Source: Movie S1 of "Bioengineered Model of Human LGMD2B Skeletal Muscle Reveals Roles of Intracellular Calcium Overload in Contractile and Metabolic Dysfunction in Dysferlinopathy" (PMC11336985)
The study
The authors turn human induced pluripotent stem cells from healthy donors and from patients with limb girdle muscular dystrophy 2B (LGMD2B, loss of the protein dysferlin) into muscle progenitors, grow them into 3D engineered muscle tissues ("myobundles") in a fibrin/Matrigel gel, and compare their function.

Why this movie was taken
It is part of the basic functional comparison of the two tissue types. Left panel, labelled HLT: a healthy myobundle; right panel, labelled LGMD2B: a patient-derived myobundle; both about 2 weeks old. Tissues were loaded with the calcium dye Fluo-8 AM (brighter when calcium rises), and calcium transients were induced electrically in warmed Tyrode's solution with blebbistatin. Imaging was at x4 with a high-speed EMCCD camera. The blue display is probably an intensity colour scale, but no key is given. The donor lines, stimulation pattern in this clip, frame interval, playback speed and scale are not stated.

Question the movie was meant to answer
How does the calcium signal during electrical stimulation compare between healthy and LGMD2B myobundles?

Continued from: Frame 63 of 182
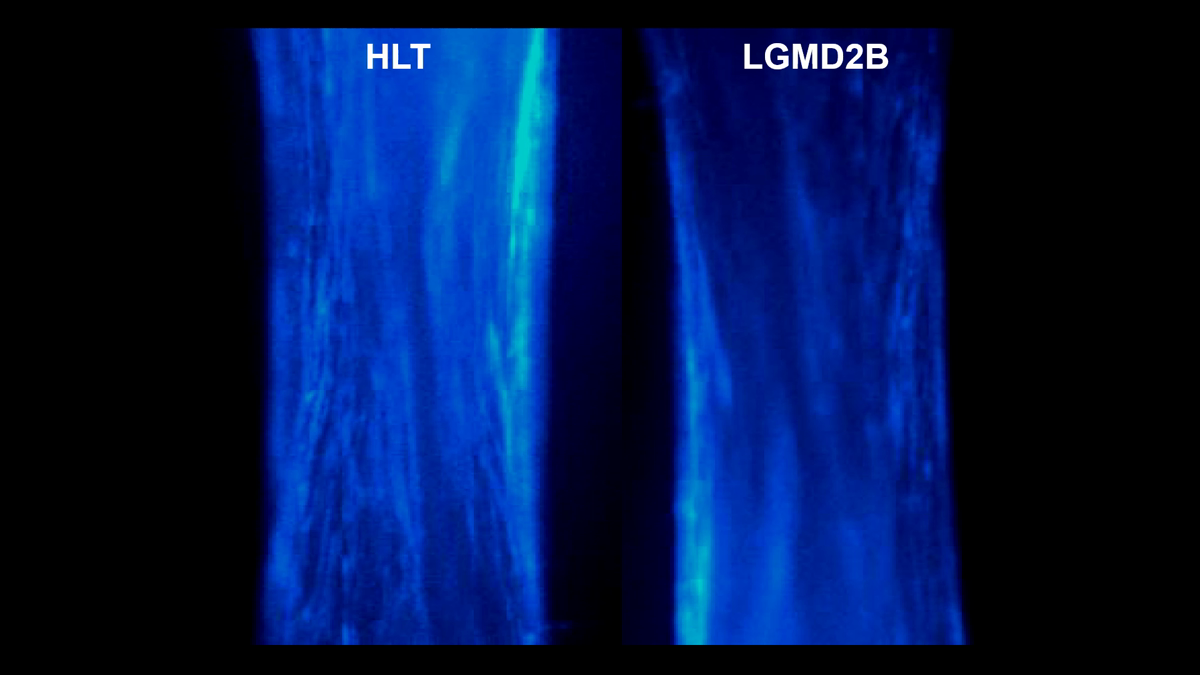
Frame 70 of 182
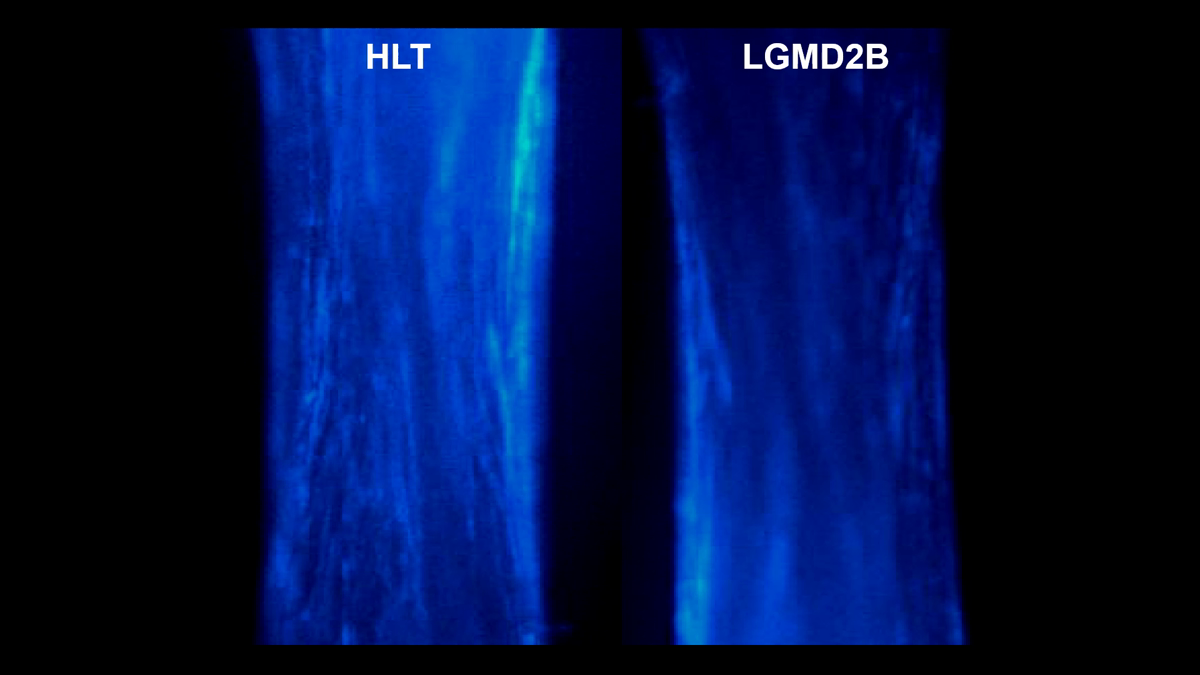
Calcium is still leaving the cytosol in both myobundles, but clearance now looks slower: each tissue loses about a third of its remaining rise over these seven frames, a clear fall, yet at roughly half the per-frame rate of the first frames of decay. A fast fall followed by a shallower tail is what SERCA would produce as free calcium drops and the pumps become less saturated, while calcium coming off troponin and other buffers keeps resupplying the cytosol. Slow dye unbinding could add to the tail.

The healthy margin strand dims and narrows, and fibres on the opposite side fade with it. In the patient bundle the bright margin, the central strand and the finer strands of the far margin all weaken, and the core grows dark though not yet as dark as at rest. No fibre brightens again, so the dysferlin-deficient fibres show no visible after-release at this resolution. The healthy tissue still looks brighter, but it also started brighter; as a share of its own rise, the signal left is similar in the two bundles, so nothing here indicates a difference in calcium removal.

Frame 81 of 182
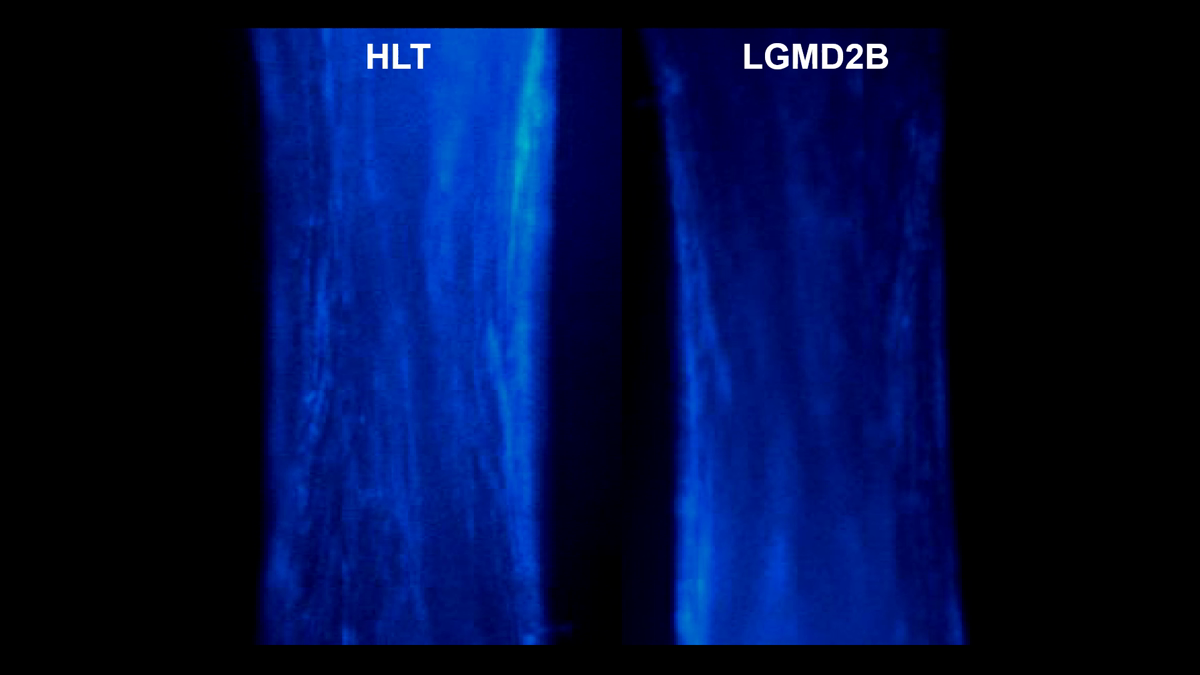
Both myobundles are still in the slow tail of calcium recovery, and the healthy and LGMD2B fibres follow much the same course. Fluo-8 drifts down by little more than flicker per step, but the drift keeps one direction and adds up to about a third of what was left: the healthy margin strand loses more of its brightness, and in the patient bundle the lower margin and the central strand fade while the core stays dark. The strands that stayed brightest show the clearest loss, so contrast between neighbouring fibres is shrinking, as expected if the evoked calcium is draining away.

Recovery is not finished. Roughly a fifth of the rise remains in each tissue, most visibly in the fine strands opposite the bright margins, which were faint at rest. SERCA is probably refilling the stores against calcium still coming off buffers, and Fluo-8 may release its calcium late. Bleaching is unlikely to contribute much, because the resting signal held steady before the stimulus. No region brightens again, so dysferlin loss has produced no visible after-release, though small local leaks would escape detection at x4.

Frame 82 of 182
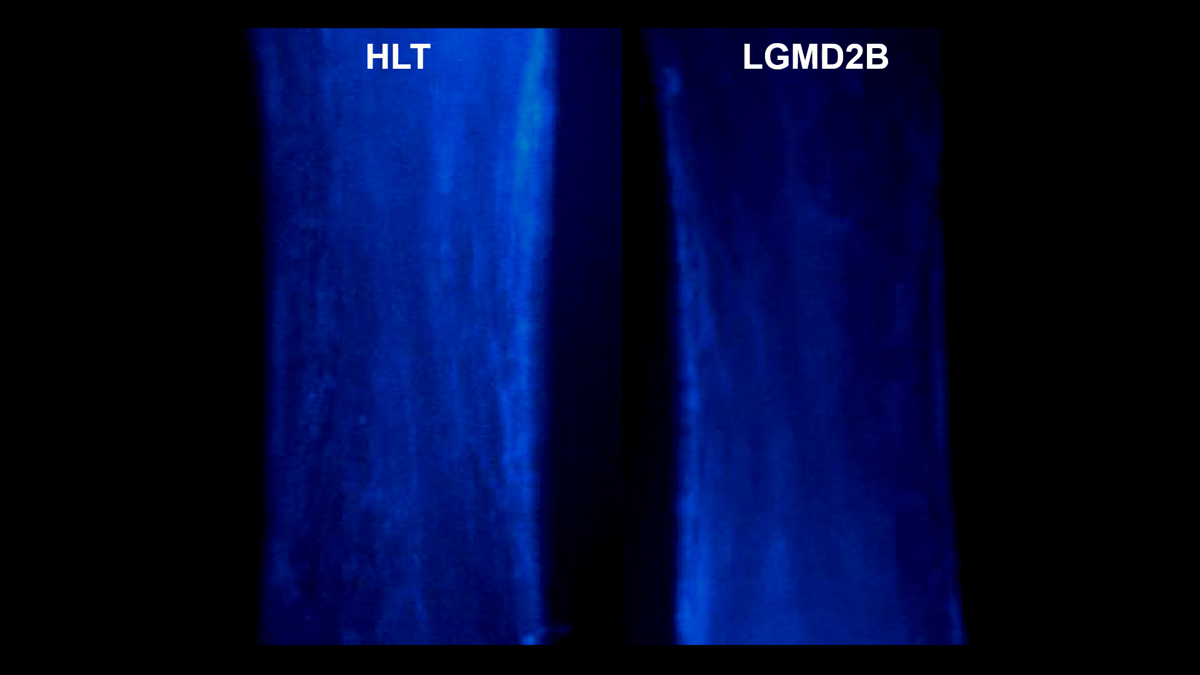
Both myobundles appear back at rest, but the fibres did not clear their remaining calcium in this step: the clip has returned to its opening frame. The Fluo-8 pattern in both tissues now matches frame 1 in detail, including the healthy margin, the faint fine strands and the dim patient core, and both tissues jump together.

Nothing biological is recorded across this step, and it should not be used to measure clearance. The recorded transient ends with roughly a fifth of the rise still present in both bundles, so the last part of SERCA's work, and any late difference in recovery without dysferlin, lies beyond what was shown.

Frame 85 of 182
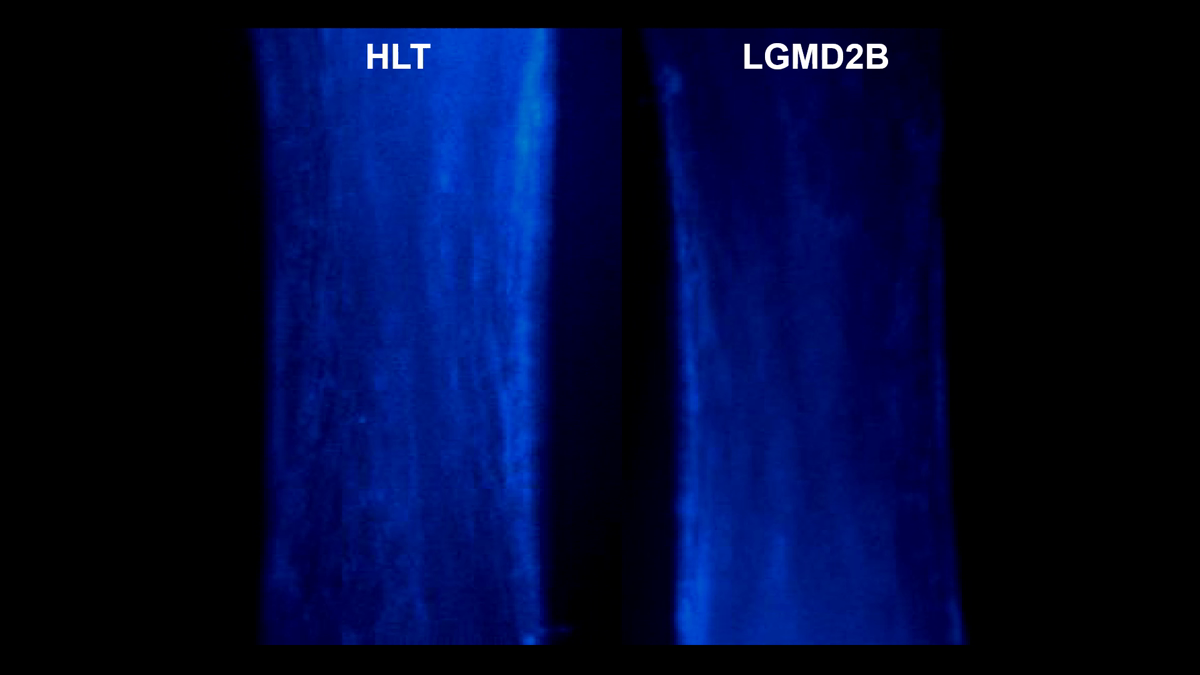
Both myobundles are at rest because these frames repeat the opening of the recording, before stimulation, rather than showing fibres that have recovered from it. Fluo-8 matches the first four frames of the clip, flicker included: the healthy margin is brightest, the LGMD2B margin and its brighter end keep their pattern, and the patient core is dim.

The quiet level therefore says nothing new about SERCA balance, store refilling or leak after the transient. Nor can the absence of spontaneous release in these frames count as evidence against after-release in dysferlin-deficient fibres. A longer recording after the train, or a second real stimulus, would be needed for that.

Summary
Myobundle fibres convert electrical excitation into calcium release. In skeletal muscle generally, Cav1.1 senses depolarisation and opens ryanodine receptors, and SERCA then refills the sarcoplasmic reticulum. No frame interval or stimulus marker is given, so times are frame numbers.

The clip holds one transient per tissue, 81 frames long, and then loops: frames 82–162 repeat it, and frames 163–182 begin it again. Both tissues rested through frame 19. At frame 20 Fluo-8 jumped along both bundles without a visible travelling front, reaching roughly two thirds to three quarters of the final rise, and it crept upward on a plateau until about frame 52 in the healthy bundle and 54 in the patient bundle. A stimulus train that keeps reopening ryanodine receptors is the likeliest cause. Both then cleared calcium, reaching half of the rise at about frames 61–63, with a slow tail that still held about a fifth of the rise when the recording ended. Fibres also slid slowly along the tissue axis during the plateau and returned as calcium fell, so blebbistatin had probably not abolished all movement.

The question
In this pair, the two tissues respond alike. Dysferlin-deficient fibres release calcium on the same frame, sustain it at least as long and clear it on nearly the same schedule. The healthy bundle looks brighter throughout, but it was already brighter at rest. Above its own baseline, the patient rise is about as large or somewhat larger as a fraction, and equal to somewhat smaller in absolute display units. These figures are approximate because the colour scale has no key, its zero is unknown and the brightest healthy strand reaches its ceiling. The movie therefore shows no clear deficit, but one bundle per group cannot exclude a modest one: isolated dysferlin-null mouse fibres show transients about 15–20% smaller in some studies and no difference in another [PMC9669649, PMC8342512]. Complete recovery and after-release cannot be judged, because the loop restarts too early.

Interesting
First, fibres slide lengthwise by about 1% of the visible length in the healthy bundle and about 0.5% in the patient bundle, lagging calcium and reversing with it. Residual myosin activity, or shortening of a part outside the view, could cause this. Confidence is high for the movement and low for the cause or any disease difference. Force recording with graded blebbistatin would test it.

Second, one patch of the patient upper core loses about a third of its rise between frames 21 and 32 while neighbouring strands hold or gain. Some fibres may lose release during sustained stimulation, but movement out of focus at the same time is a strong alternative. Confidence is high for the dimming and low for a calcium cause. A ratiometric indicator, per-fibre traces and dysferlin re-expression would help.

Third, the healthy signal starts to fall about two frames before the patient signal, although both rose on the same frame. Patient fibres may hold release slightly longer, or the two stimuli may simply have ended at different times. Confidence is high for the offset and low for biology. Recordings with the stimulus marked, in several bundles per line, would separate these.

